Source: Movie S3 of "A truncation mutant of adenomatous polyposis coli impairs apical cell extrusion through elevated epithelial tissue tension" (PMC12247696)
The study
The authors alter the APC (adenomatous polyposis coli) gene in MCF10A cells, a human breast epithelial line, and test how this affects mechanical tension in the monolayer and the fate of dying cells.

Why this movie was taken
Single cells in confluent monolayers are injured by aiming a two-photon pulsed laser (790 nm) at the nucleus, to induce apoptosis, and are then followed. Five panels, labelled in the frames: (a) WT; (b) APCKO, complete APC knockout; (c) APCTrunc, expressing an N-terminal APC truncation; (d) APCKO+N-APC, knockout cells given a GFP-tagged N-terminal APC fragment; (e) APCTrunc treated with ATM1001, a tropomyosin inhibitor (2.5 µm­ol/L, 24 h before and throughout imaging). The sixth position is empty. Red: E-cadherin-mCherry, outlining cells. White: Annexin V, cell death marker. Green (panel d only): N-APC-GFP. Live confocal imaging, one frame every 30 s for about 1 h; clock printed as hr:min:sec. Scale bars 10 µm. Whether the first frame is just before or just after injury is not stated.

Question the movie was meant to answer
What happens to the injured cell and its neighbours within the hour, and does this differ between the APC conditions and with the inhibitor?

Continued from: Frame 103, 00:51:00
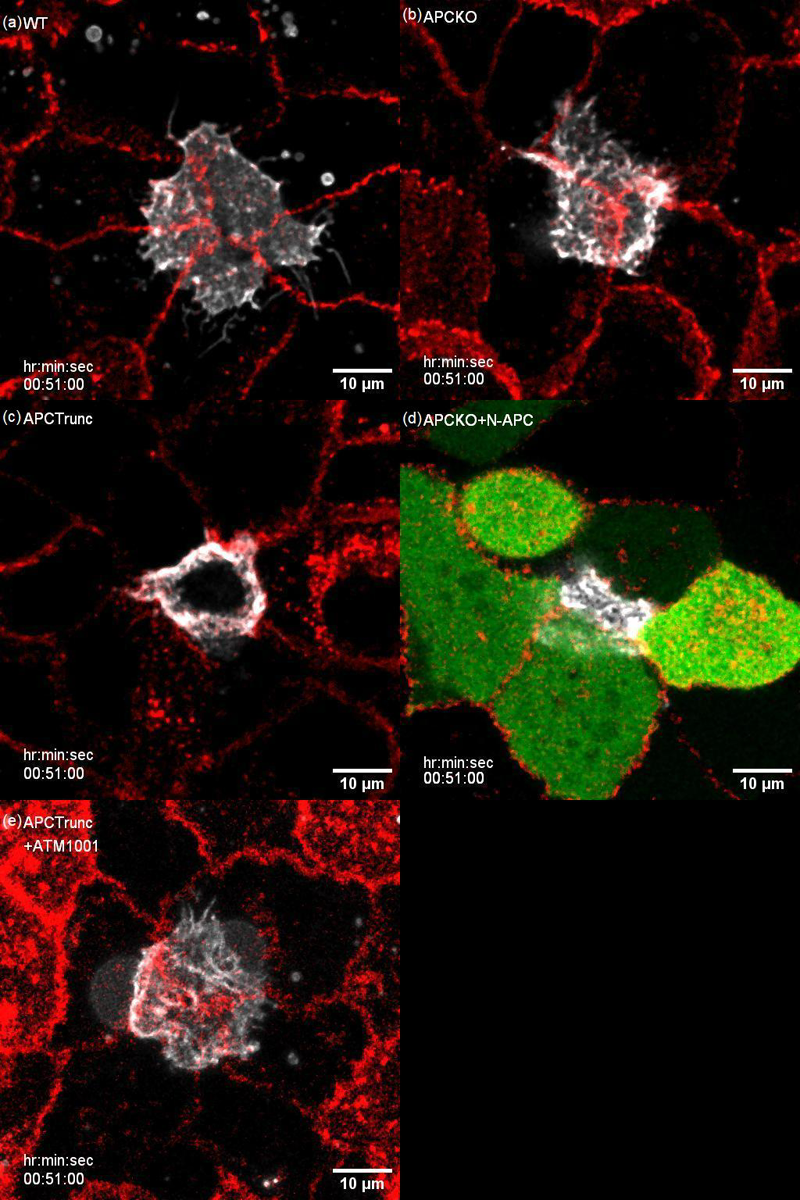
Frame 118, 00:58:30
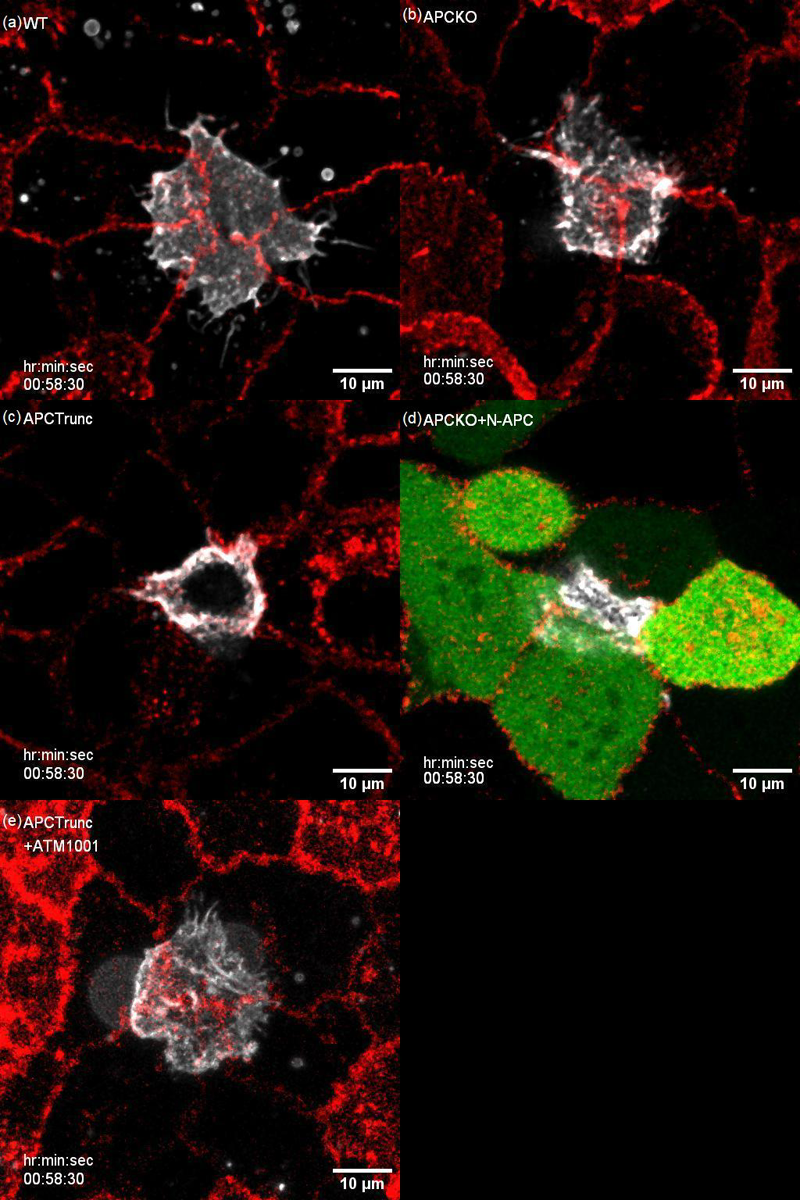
The hour ends with neighbours meeting across the dying cell in WT and APCKO, though neither has visibly cleared the corpse. In WT, borders from the two sides stop a couple of micrometres apart, one group ending in a bright spot that is probably a forming multicellular junction, so the seal is close but not visibly complete. Annexin V still fills a broad footprint, and its outer threads bend and sway without a general retraction, so many attachments persist. In APCKO, the junction continues unbroken from the convergence point past the corpse's edge, and the ruffled Annexin V sheet becomes slightly more compact.

APCTrunc keeps its thick Annexin V rim and open interior, now contracted to well under half its early area. With ATM1001, neighbour borders remain converged inside the blebbing corpse's footprint, more like WT and APCKO than the untreated ring, though continuity is unproven. In the rescue, the strongly N-APC-expressing neighbour shrinks further, and the corpse stays partly covered.

Across these single examples, neighbours bridged the corpse fastest without APC and later in WT; APCTrunc contracted as a ring and did not close. Membrane damage alone did not set the pace. Tension itself was not measured here.

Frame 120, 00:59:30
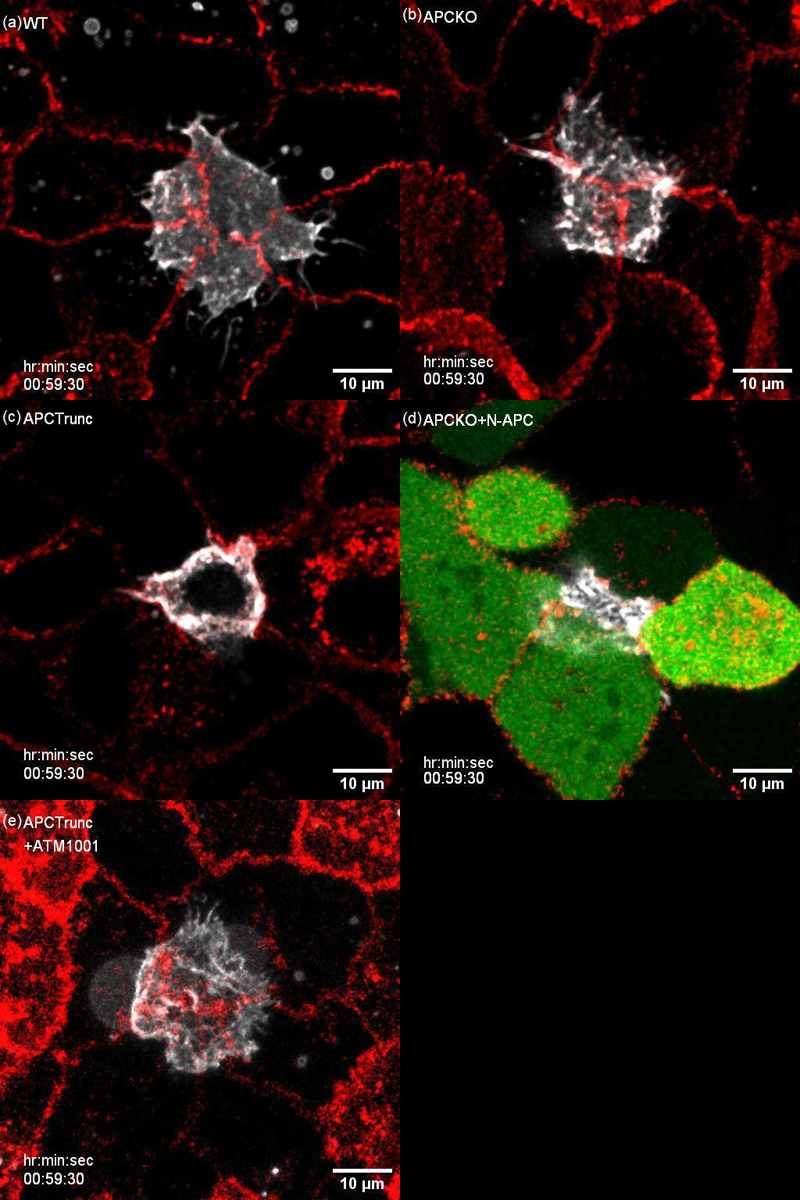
None of the five sheets changes visibly over this last minute, so the dying cells and their neighbours are now remodelling too slowly to resolve at this interval. In WT and APCKO, the E-cadherin borders that neighbours have built across the corpse hold their positions. The new contacts are therefore stable for now, although a small gap may remain beside the bright junctional spot in WT. Annexin V-positive membrane still overlaps them, so sealing comes before corpse clearance in these examples.

The APCTrunc target keeps its open interior and an E-cadherin-containing rim, consistent with continued attachment to its neighbours. With ATM1001, the blebs neither grow nor collapse and the E-cadherin patches only flicker, while the rescued sheet's corpse also stays in place. Recording ends before these three reach a clear outcome, so slow closure cannot be told from failed closure. A steady outline also does not reveal how much tension the junctions carry.

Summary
An epithelium stays sealed when a cell dies because E-cadherin junctions couple the dying cell to its neighbours, which can remake contacts across its place. All five sheets were intact at 00:00:00. Annexin V then marked phosphatidylserine exposure or membrane leakage, from about 3 to 4 min in the earliest targets and by 13:30 in all. APCKO neighbours extended borders into the dying cell from 4 to 5 min and joined by about 18 min, while its footprint shrank by roughly a third. WT's target first swelled from about 440 to 730 µm² and lost its E-cadherin rim; neighbours crossed it from about 38 min and nearly sealed by the end. In both, Annexin V-positive membrane persisted. APCTrunc's target stayed ringed by E-cadherin and contracted from about 450 to 170 µm², mostly by 28:30, then stalled open. With ATM1001, that ring was replaced by neighbour borders converging inside a fringed, blebbing corpse from about 13:30. In the rescue, neighbours covered half the corpse by 13:30, then slowed, while one strongly expressing neighbour later shrank away.

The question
Partly answered. Neighbours closed across the injured cell fastest in APCKO (13:30, 21:00) and later in WT (51:00, 59:30). In APCTrunc, neighbours did not cross the cell; its ring narrowed without closing (13:30 to 51:00). ATM1001 changed this: the target lost its enclosing ring, and neighbour borders converged across it, as in WT and APCKO, though a continuous seal was not clear. The rescue began early but ended partly covered. Every target gained Annexin V, so the differences lie mainly in what followed membrane damage. No corpse visibly cleared. With one plane and one cell per condition, the movie cannot establish apical versus basal extrusion, tension, reproducibility or whether N-APC restores the knockout.

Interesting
Two ways of closing appear. WT and APCKO neighbours join across a corpse that is still broad, whereas APCTrunc contracts as an intact ring and stalls. In MDCK sheets, basal lamellipodia and a purse-string act together in extrusion (PMC7810754); truncated APC might shift the balance, but one plane could also show different heights. I am fairly confident of the order, not the mechanism. Z-stacks with actin and myosin reporters, plus a permeability tracer, would test it.

ATM1001 replaces the APCTrunc ring with converging neighbour borders. The drug was designed against the tropomyosin Tpm3.1 (PMC5854615), so Tpm3.1-bound actin may hold that ring in place; cell variation could explain one example. The large blebs are not good evidence for a drug effect, since an untreated WT organoid corpse in the same study also forms one. Replicates, drug washout, tropomyosin depletion and recoil after junction ablation would help.

In the rescue, one strongly N-APC-expressing neighbour shrinks and rounds from about 32 min, fastest from 40 to 47 min, while another advances about 5 µm onto the corpse early on. High N-APC might alter contractility or adhesion, or the shrinking cell may be stressed or leaving the plane. The area loss is clear; its cause is not. Volume imaging, death markers and graded expression, with GFP-only and uninjured controls, would separate these.

